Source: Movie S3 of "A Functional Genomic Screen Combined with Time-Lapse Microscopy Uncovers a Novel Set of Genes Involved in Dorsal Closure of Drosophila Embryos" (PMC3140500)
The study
The authors inject double-stranded RNA into early Drosophila embryos to silence genes one at a time (RNAi), then film the living embryos during dorsal closure, the stage when epithelial sheets from the two sides cover a gap on the embryo's back. They test which genes play a part in this process.

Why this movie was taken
It compares a wild-type embryo with embryos injected with dsRNA against one of four genes. Five panels are stacked, labelled from top to bottom: wild type; Arf51F (an Arf-family small GTPase); pbl (pebble, an activator of Rho-family GTPases); Kr (Krüppel, a patterning transcription factor); ptc (patched, the Hedgehog receptor). All embryos carry the ZCL0423 EGFP protein trap, shown in grey, which marks the leading edge in the first row of cells of each epithelial sheet. Views are dorsal, probably with anterior to the left as in the matching figure. The printed clock runs from 0 to 198 min over 100 frames, about 2 min apart. The caption gives a 50 µm scale bar.

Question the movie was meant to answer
How do the shape of the dorsal opening, the movement of its edges and its final state compare between the wild-type embryo and each silenced embryo?

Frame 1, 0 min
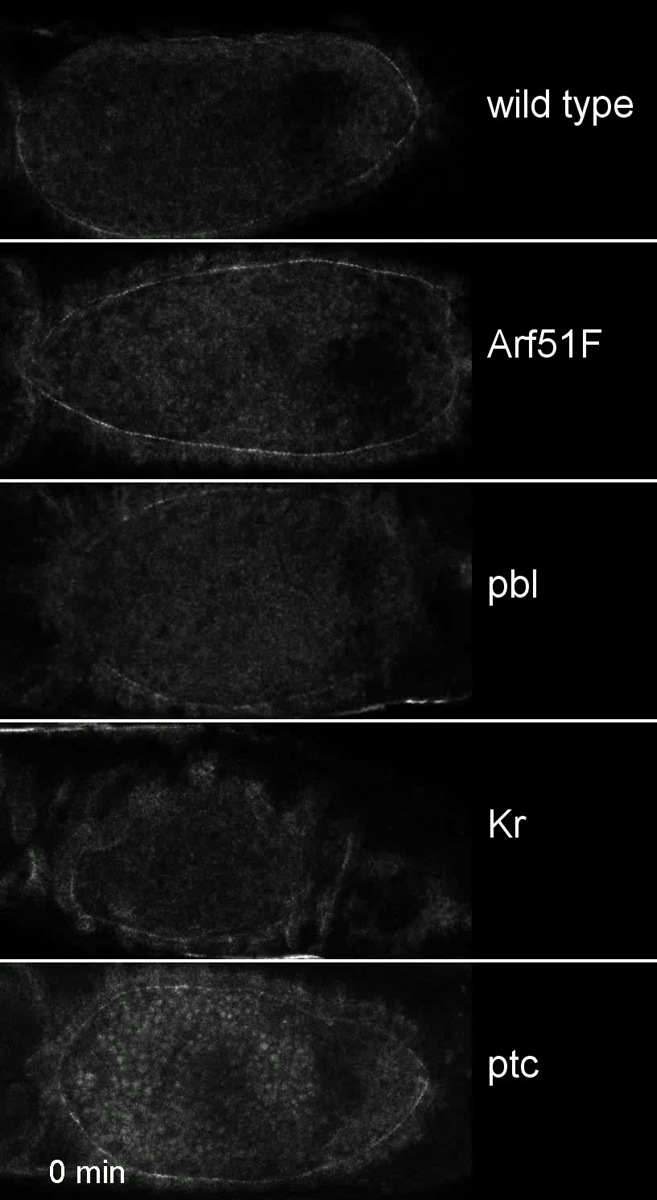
Each embryo's back is still covered by the amnioserosa, a sheet of large, flat cells over the yolk, and the lateral epidermis surrounds it. From other work, closure combines amnioserosa cells constricting and dropping out, an actomyosin cable pulling in the first epidermal row, and zippering at the two corners (canthi), where filopodia and lamellipodia from opposing cells match up segments and fuse them. The experiment asks which parts of this machinery, or of the patterning that sets it up, fail when each gene is silenced.

All five embryos are open at the start, and ZCL0423 is still weak along most edges. The wild-type leading edge surrounds a wide, blunt oval, so zippering has made little headway; one flank lies at the visible rim of the embryo, where its edge is hard to follow. The Arf51F edge is smooth and the best marked, already converging to a point at the presumed anterior end. The pbl opening is as wide as wild type but shorter and rounder, and its edge is faint and broken. A pbl mutant filmed in the same study also has a patchy edge, so loss of Pebble, which cytokinesis needs, probably contributes, alongside stage and focus. The Kr opening is short, with less than half the wild-type area, bordered by irregular, folded epidermis, consistent with Krüppel's role in forming the thoracic and anterior abdominal segments. The ptc embryo has a lens-shaped opening with a speckled interior. Starting shapes and perhaps stages differ, so rates must be compared cautiously.

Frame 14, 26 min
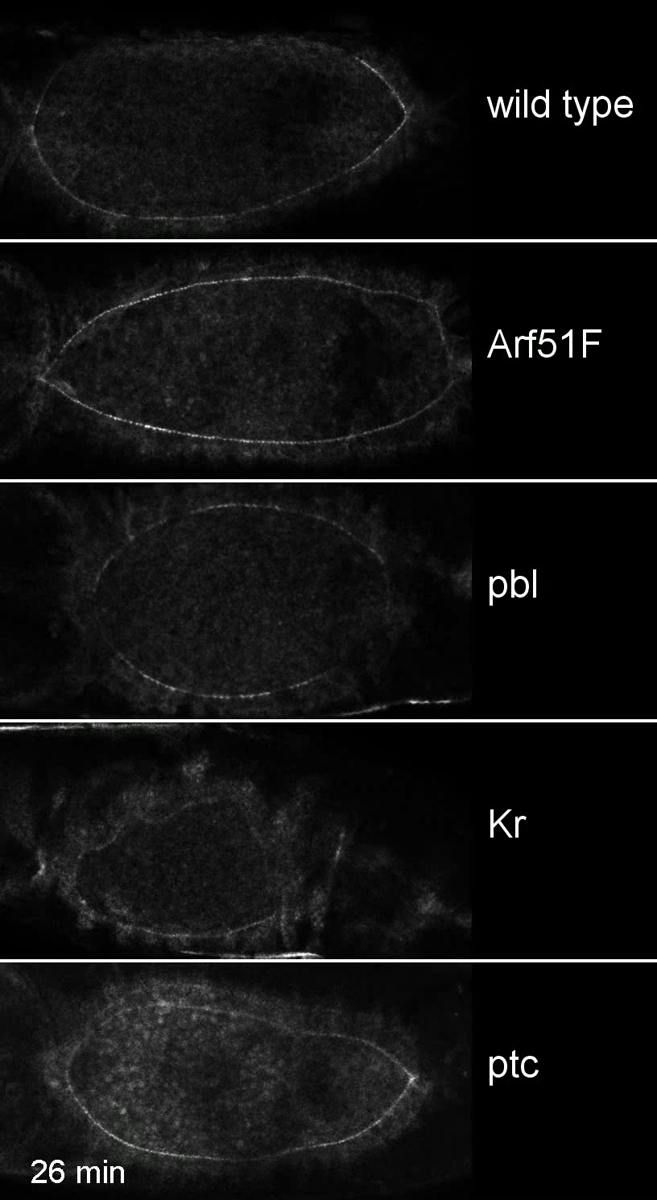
All five embryos have begun drawing their epidermal flanks over the amnioserosa, by steady movement rather than a burst. The wild-type opening has lost about a sixth of its area, and its presumed posterior canthus has sharpened. Only one wild-type flank clearly advances; the other hardly shifts at the rim of the embryo, where the view is nearly edge-on, so its movement is probably underestimated. Amnioserosa contraction and tension along the first epidermal row probably drive most of this early movement, since no long fused seam is visible.

The Arf51F flanks advance while staying smooth; the anterior canthus is now a sharp point with perhaps a very short seam behind it, but the posterior end stays blunt. The ptc opening narrows unevenly, one flank bending inward toward the pointed posterior canthus, suggesting locally unequal pulling or resistance.

The pbl opening becomes a fairly regular oval and shrinks about as fast as any, though about half of its edge is still weak or unmarked. ZCL0423 strengthens along the edge in every embryo, probably because the marker accumulates there as closure begins, with focus contributing. The Kr edge becomes clearer and contracts slightly, but remains angular beside folded epidermis. No embryo is yet visibly stalled.

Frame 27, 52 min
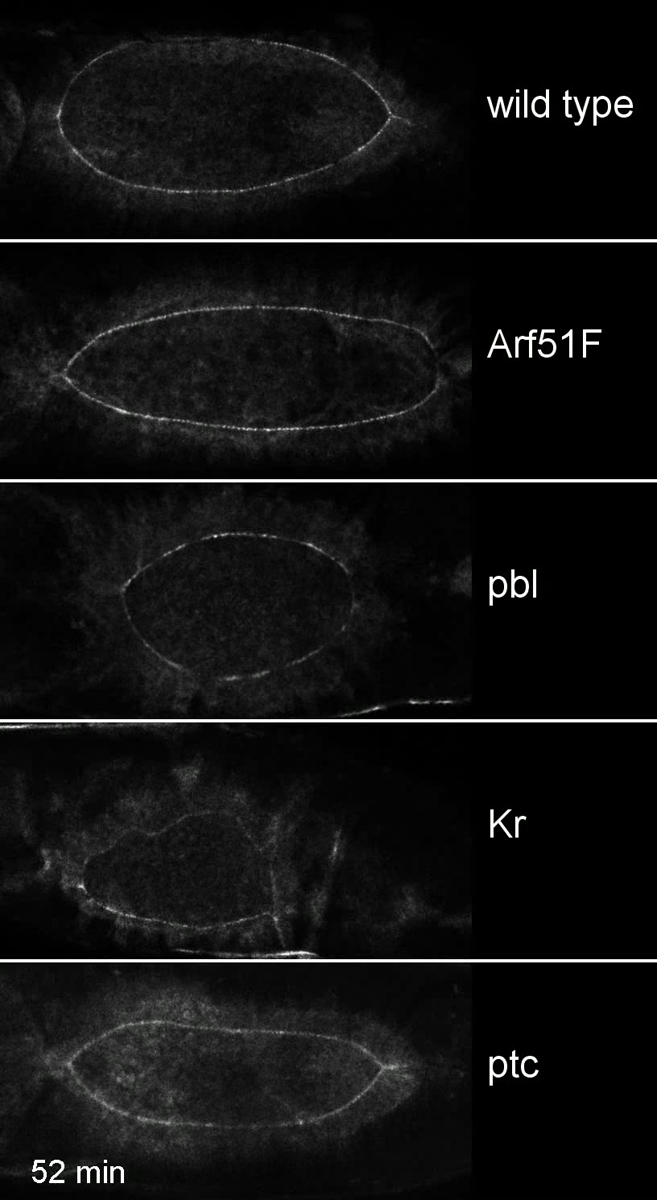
The wild-type embryo has begun zippering as well as pulling in its flanks: its opening is narrower and shorter, and a short ZCL0423-marked line now trails behind the pointed posterior canthus, probably where opposing first-row cells have met. Its anterior end remains rounded. Almost all the narrowing still comes from one flank, because the other lies nearly edge-on at the rim of the embryo.

The ptc embryo narrows most, by roughly a third, with both canthi pointed and a similar short posterior seam. Its inward-bent flank has largely straightened, so any uneven pulling was temporary. The Arf51F flanks also advance smoothly, narrowing the opening by about a quarter, but the posterior end stays blunt, so closure is probably lopsided between its two canthi. Both openings are now about three times as long as wide, against about twice in wild type.

The pbl opening loses about a quarter of both its length and its width, so it stays round, and no seam trails behind either end. Its cells are probably drawn in from all sides, more like a purse string than a zipper, and the gapped edge still generates or transmits closing force.

The Kr opening changes least: one flank is notched and the posterior border lies straight against a fold, so the misshapen epidermis may resist closure. Apart from Kr, no silenced embryo lags behind wild type yet, though starting stages may differ.

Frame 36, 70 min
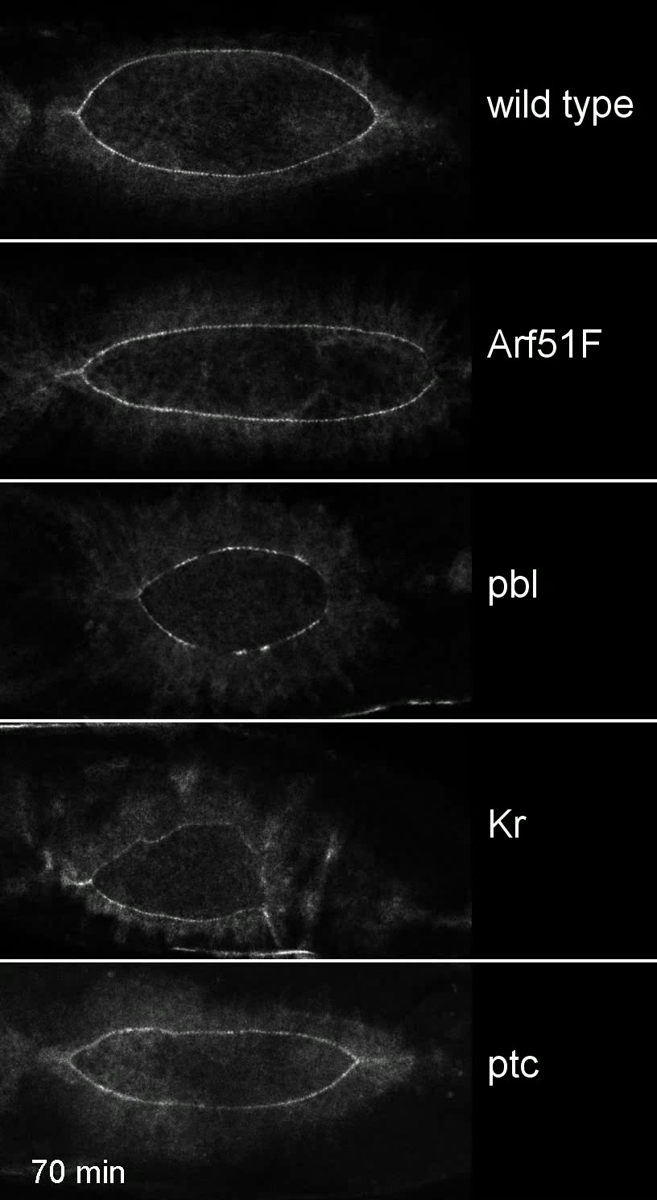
The wild-type embryo now closes from both ends: its anterior canthus has sharpened to match the posterior one, turning the blunt oval into a lens. The opening loses about a sixth of its width but only a tenth of its length, so inward movement of the flanks, probably powered by amnioserosa contraction and edge tension, still outweighs zippering.

The Arf51F and ptc flanks advance slightly faster in proportion, by about a quarter of the width, but each opening shortens mainly from one end. Arf51F lengthens a seam behind its anterior canthus while its posterior end stays blunt and weakly marked; ptc shortens almost entirely from its posterior canthus and forms a small kink near the anterior end of one flank.

The pbl opening shrinks proportionally fastest, losing about two fifths of its area despite its gapped marker, so continuous ZCL0423 signal is not needed for inward movement at this stage. It shortens without leaving a clear marked seam, so it still seems to be drawn in around its whole edge. Kr cells draw their anterior end into a point with a short seam and narrow the opening at nearly the wild-type proportional rate, so the folded epidermis does not stop flank movement.

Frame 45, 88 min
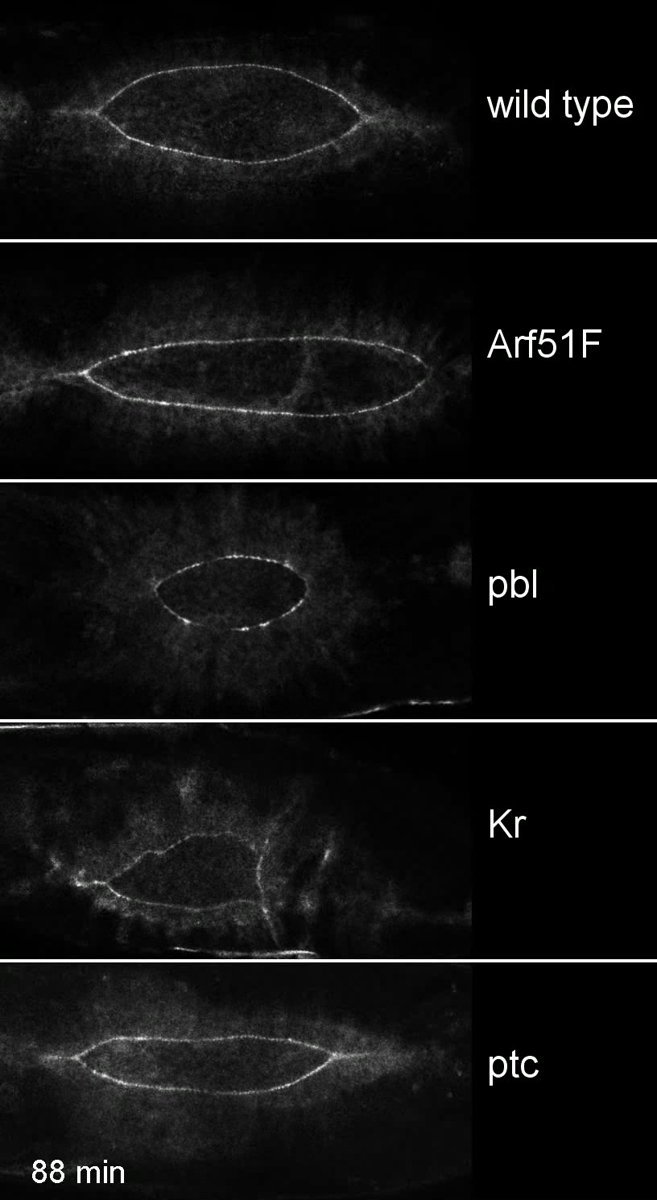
The wild-type embryo has kept closing from both canthi while its flanks advance: the opening loses roughly a fifth of its width and a tenth of its length. Its edges now curve inward near the anterior canthus, as expected if zippering draws opposing first-row cells together there.

The Arf51F flanks narrow the opening almost as fast, but its length hardly changes and the anterior canthus nearly stops. The opening becomes cigar-shaped, more than four times as long as wide against under three times in wild type; in other work, blocking zippering gives this shape (PMC6027880), so zippering probably lags behind flank movement here. The posterior end begins to taper but stays weakly marked. A faint band crosses the interior, perhaps an amnioserosa fold or underlying tissue.

The pbl opening loses nearly half its area, again the fastest proportional decline, despite a beaded edge and with no marked seam behind either end. The ptc opening is as elongated as Arf51F's, but it keeps shortening, mainly from its posterior canthus, and its flank kink flattens. Kr flanks narrow at about the wild-type rate, but the posterior border stays straight beside the fold, so shortening comes mainly from the anterior point.

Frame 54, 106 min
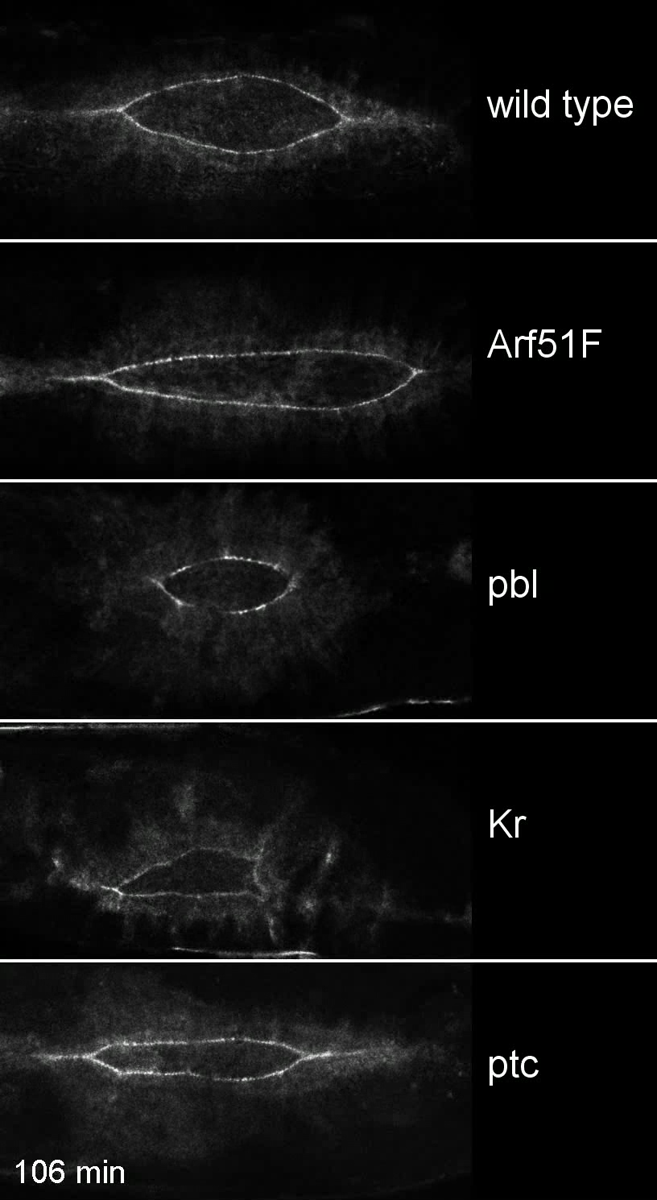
The wild-type embryo now gains more from zippering: its opening shortens by about 15% while narrowing by just over a fifth, and both canthi advance, leaving ZCL0423-marked seams behind them. The flanks are bowed mainly at mid-length, as expected when opposing cells are drawn together at each end.

The Arf51F embryo finally forms a pointed posterior canthus with a bright tip, and its anterior canthus advances again. Zippering there was probably delayed rather than blocked, though the opening still shortens less than wild type. The band crossing its interior fades, through either tissue movement or focus.

The ptc embryo zippers from both ends, faster posteriorly, while one flank bends sharply near the anterior canthus. The pbl opening loses about a third of its area, now only matching wild type; its edge grows angular at ZCL0423-rich spots, perhaps from uneven tension. Kr flanks narrow fastest, by over a third, and one straightens, but the posterior border barely advances and its marker becomes patchy beside the fold.

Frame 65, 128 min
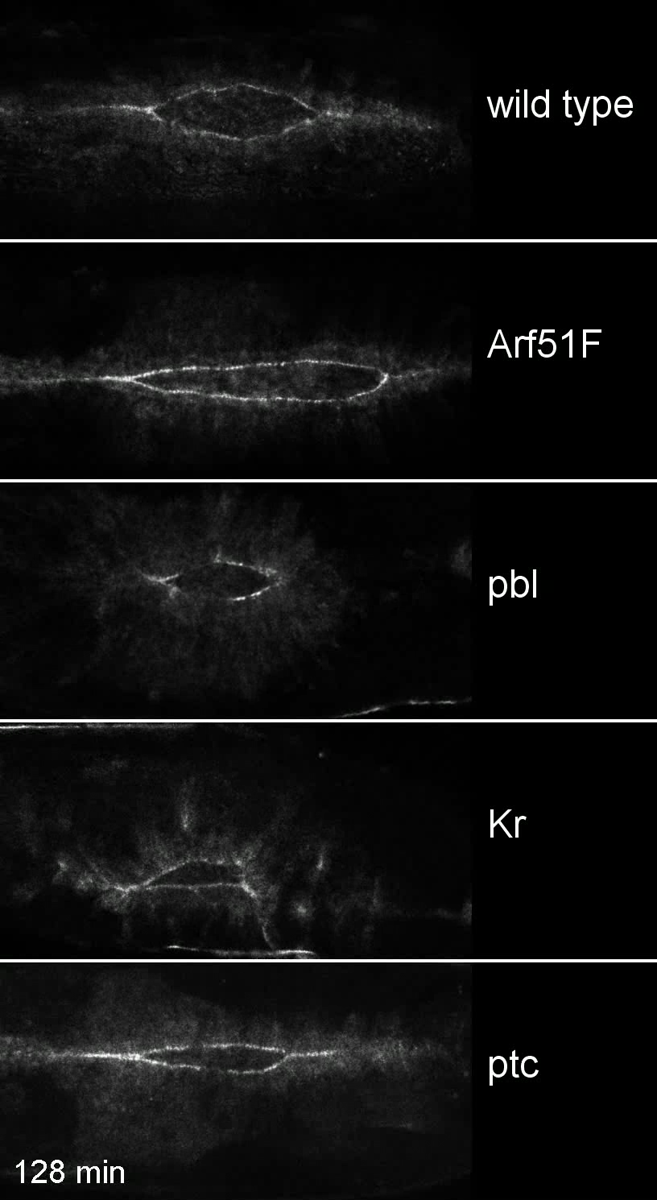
Zippering now contributes nearly as much as flank movement in the wild-type embryo: its opening loses about a quarter of its length and just under a third of its width, with both canthi advancing and leaving seams.

The ptc embryo reverses its earlier bias. Its flanks first taper together anteriorly, absorbing the sharp bend, and the anterior canthus then advances about three times as far as the posterior one. Short gaps between opposing cells probably let filopodia engage and the seam lengthen quickly.

Arf51F cells narrow their opening at about the wild-type rate and shorten it by nearly a fifth, from both ends. The posterior canthus rounds again while trailing a faint seam, so its flanks still meet at a wide angle.

The Kr posterior border shortens, its corners converging on a ZCL0423-rich spot, and moves forward; the fold therefore delayed this border rather than anchoring it. The pbl opening keeps shrinking, and a short marked seam now clearly trails its anterior canthus, so its cells can zip there; the edge beside it turns patchy and forked, perhaps from poorly aligned cells or focus.

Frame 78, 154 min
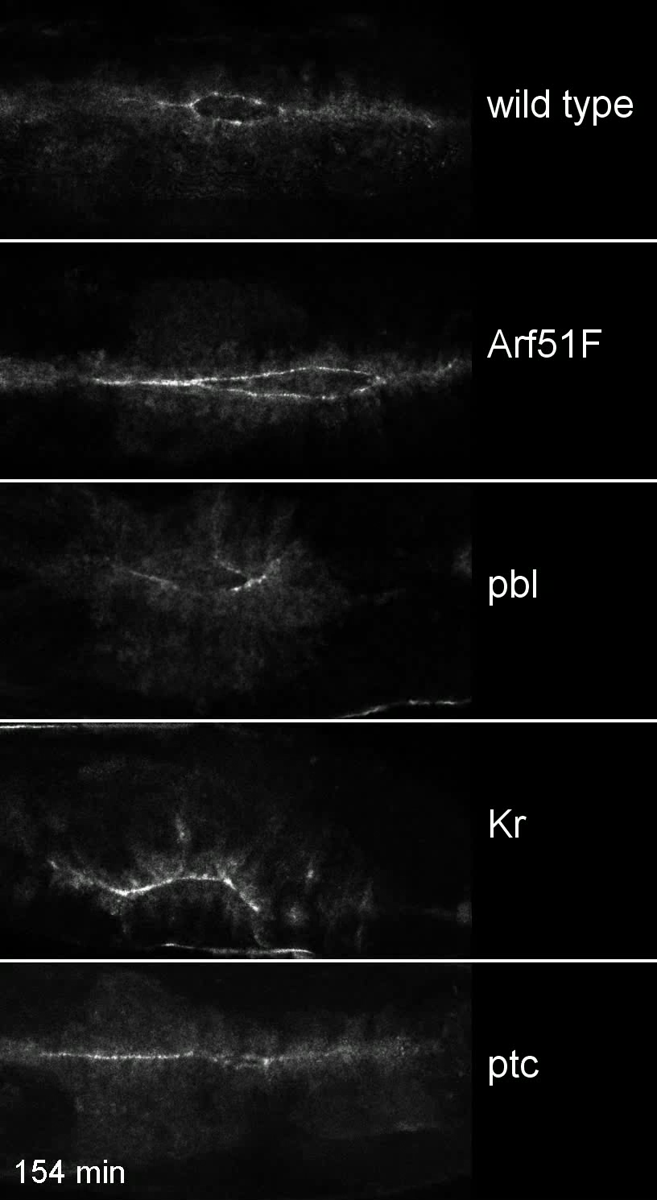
The wild-type embryo now closes by zippering and flank convergence in equal measure: the opening loses nearly half of both its length and its width, and both canthi advance about equally. The short remaining distance between flanks probably lets protrusions from opposing cells engage readily.

The Kr flanks meet first. They collapse together along nearly their whole length by about 146 min, leaving a pinhole for another few minutes and then a curved, ZCL0423-rich seam, so the misshapen epidermis bends the closure line without preventing contact. In ptc, the anterior seam lengthens rapidly and the opening shrinks to a barely visible slit beside the posterior canthus, stepped sideways from the end of the anterior seam. Opposing cells may have matched poorly, but this marker cannot show segment identity.

Arf51F loses over a quarter of its length, almost entirely from the anterior canthus; the posterior one nearly stops, so closure is again lopsided and now lags behind wild type. In pbl, the anterior fork merges into one oblique line and the dark gap shrinks to a thin wedge at the posterior canthus. The marked segments are disconnected, and whether the unmarked cells between them have fused is unclear.

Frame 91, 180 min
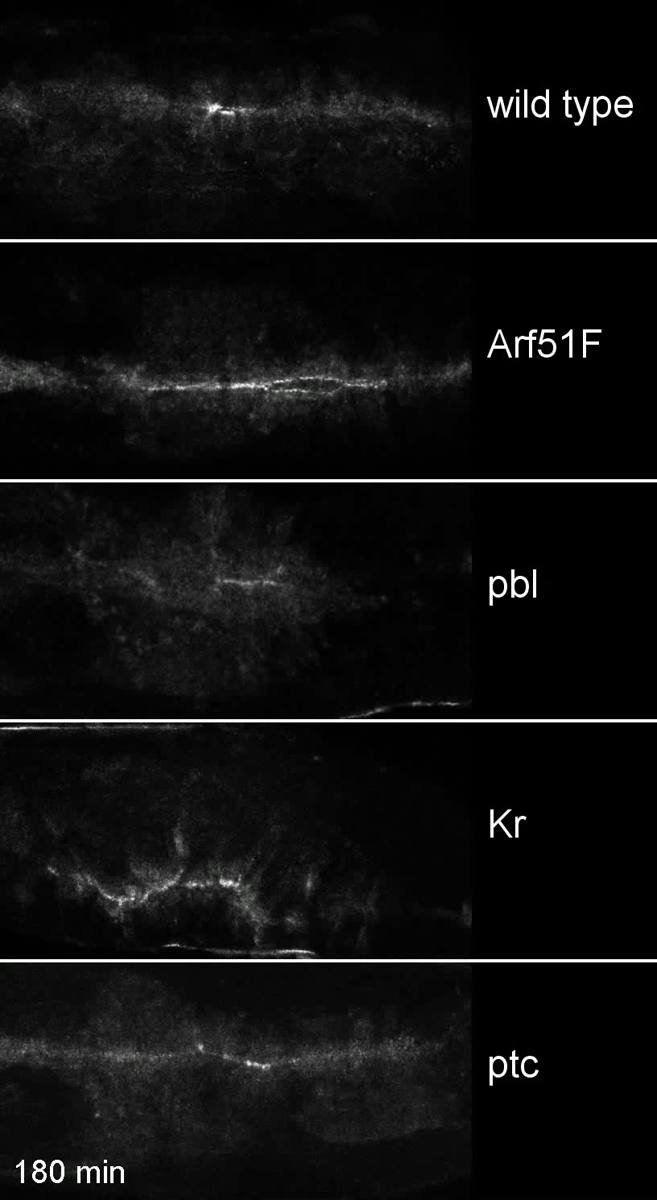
Wild-type cells finish closing at about 178 min: the opening first shortens, mostly as the posterior canthus advances, and the flanks then meet over the last blunt gap, leaving a short seam with a ZCL0423-rich focus at its anterior end. The marker has faded from older seam while the newest stays strong, so first-row cells probably dismantle or redistribute their leading-edge machinery once joined.

Arf51F alone still has a clear opening. Its length and width fall by more than half, to a thin slit, and the posterior canthus resumes advancing, though the anterior one covers more distance. Arf51F silencing therefore delays the final meeting rather than preventing it so far, although starting stage may contribute.

In ptc, the last slit closes by about 158 min into one oblique seam with bright spots at each end, and the sideways step between them then roughly doubles, so later remodelling widens the misalignment instead of correcting it. Kr's closed seam grows more sharply bent and its marker patchier, probably because the folded epidermis keeps deforming it. The last pbl wedge fills by about 164 min and its forked posterior edge flattens into one short line with no visible gap, suggesting closure, though its anterior segments fade too far to confirm fusion.

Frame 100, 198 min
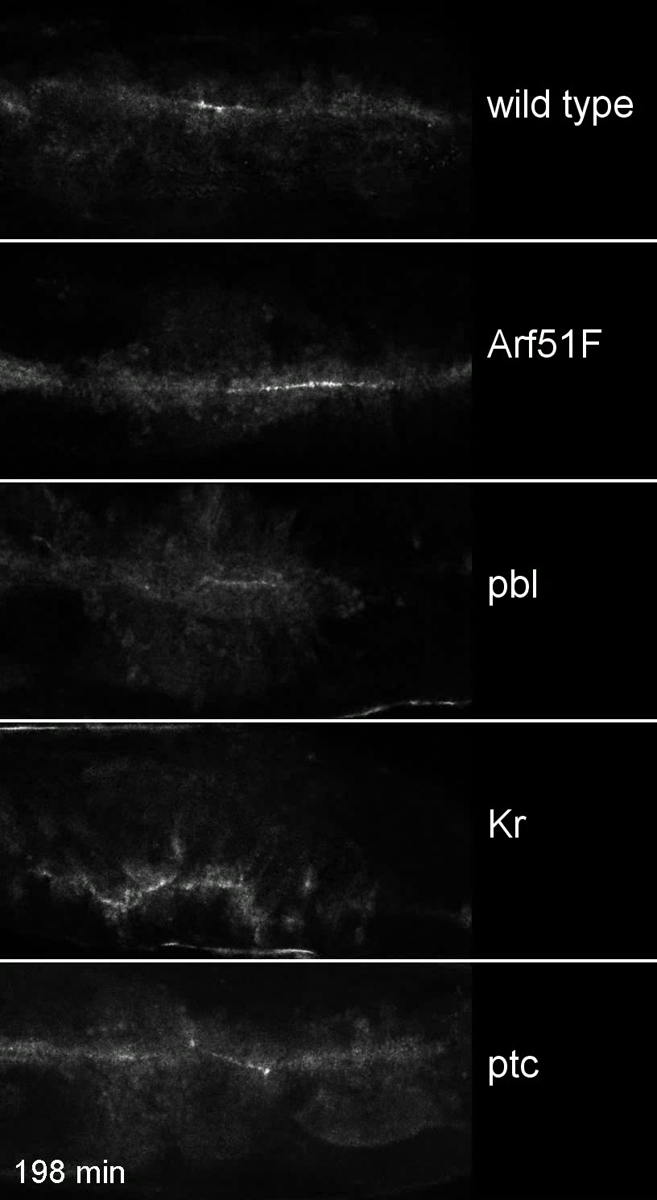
The Arf51F embryo completes closure at about 194–196 min, some 16–18 min after wild type. Its anterior canthus covers nearly all the remaining distance while the posterior one barely moves, so the last slit disappears near the posterior end. The result is a straight seam, with ZCL0423 strongest along its most recently joined stretch and faded anteriorly, as in wild type, where the latest seam also keeps most marker. Arf51F silencing, then, delays and biases zippering here without blocking it, though starting stage could explain part of the lag.

The ptc seam does not settle: its oblique step lengthens and steepens further, the sideways distance between its ends growing by about half or more. Neighbouring epidermis probably shears or stretches the join.

Wild-type and pbl cells lose marker along otherwise stable lines. Kr's seam keeps its bends as its marker dims, so the deformation has largely stopped. By the end no embryo shows a clear opening, and the remaining differences lie in timing, symmetry and seam shape; fusion in pbl stays unproven.

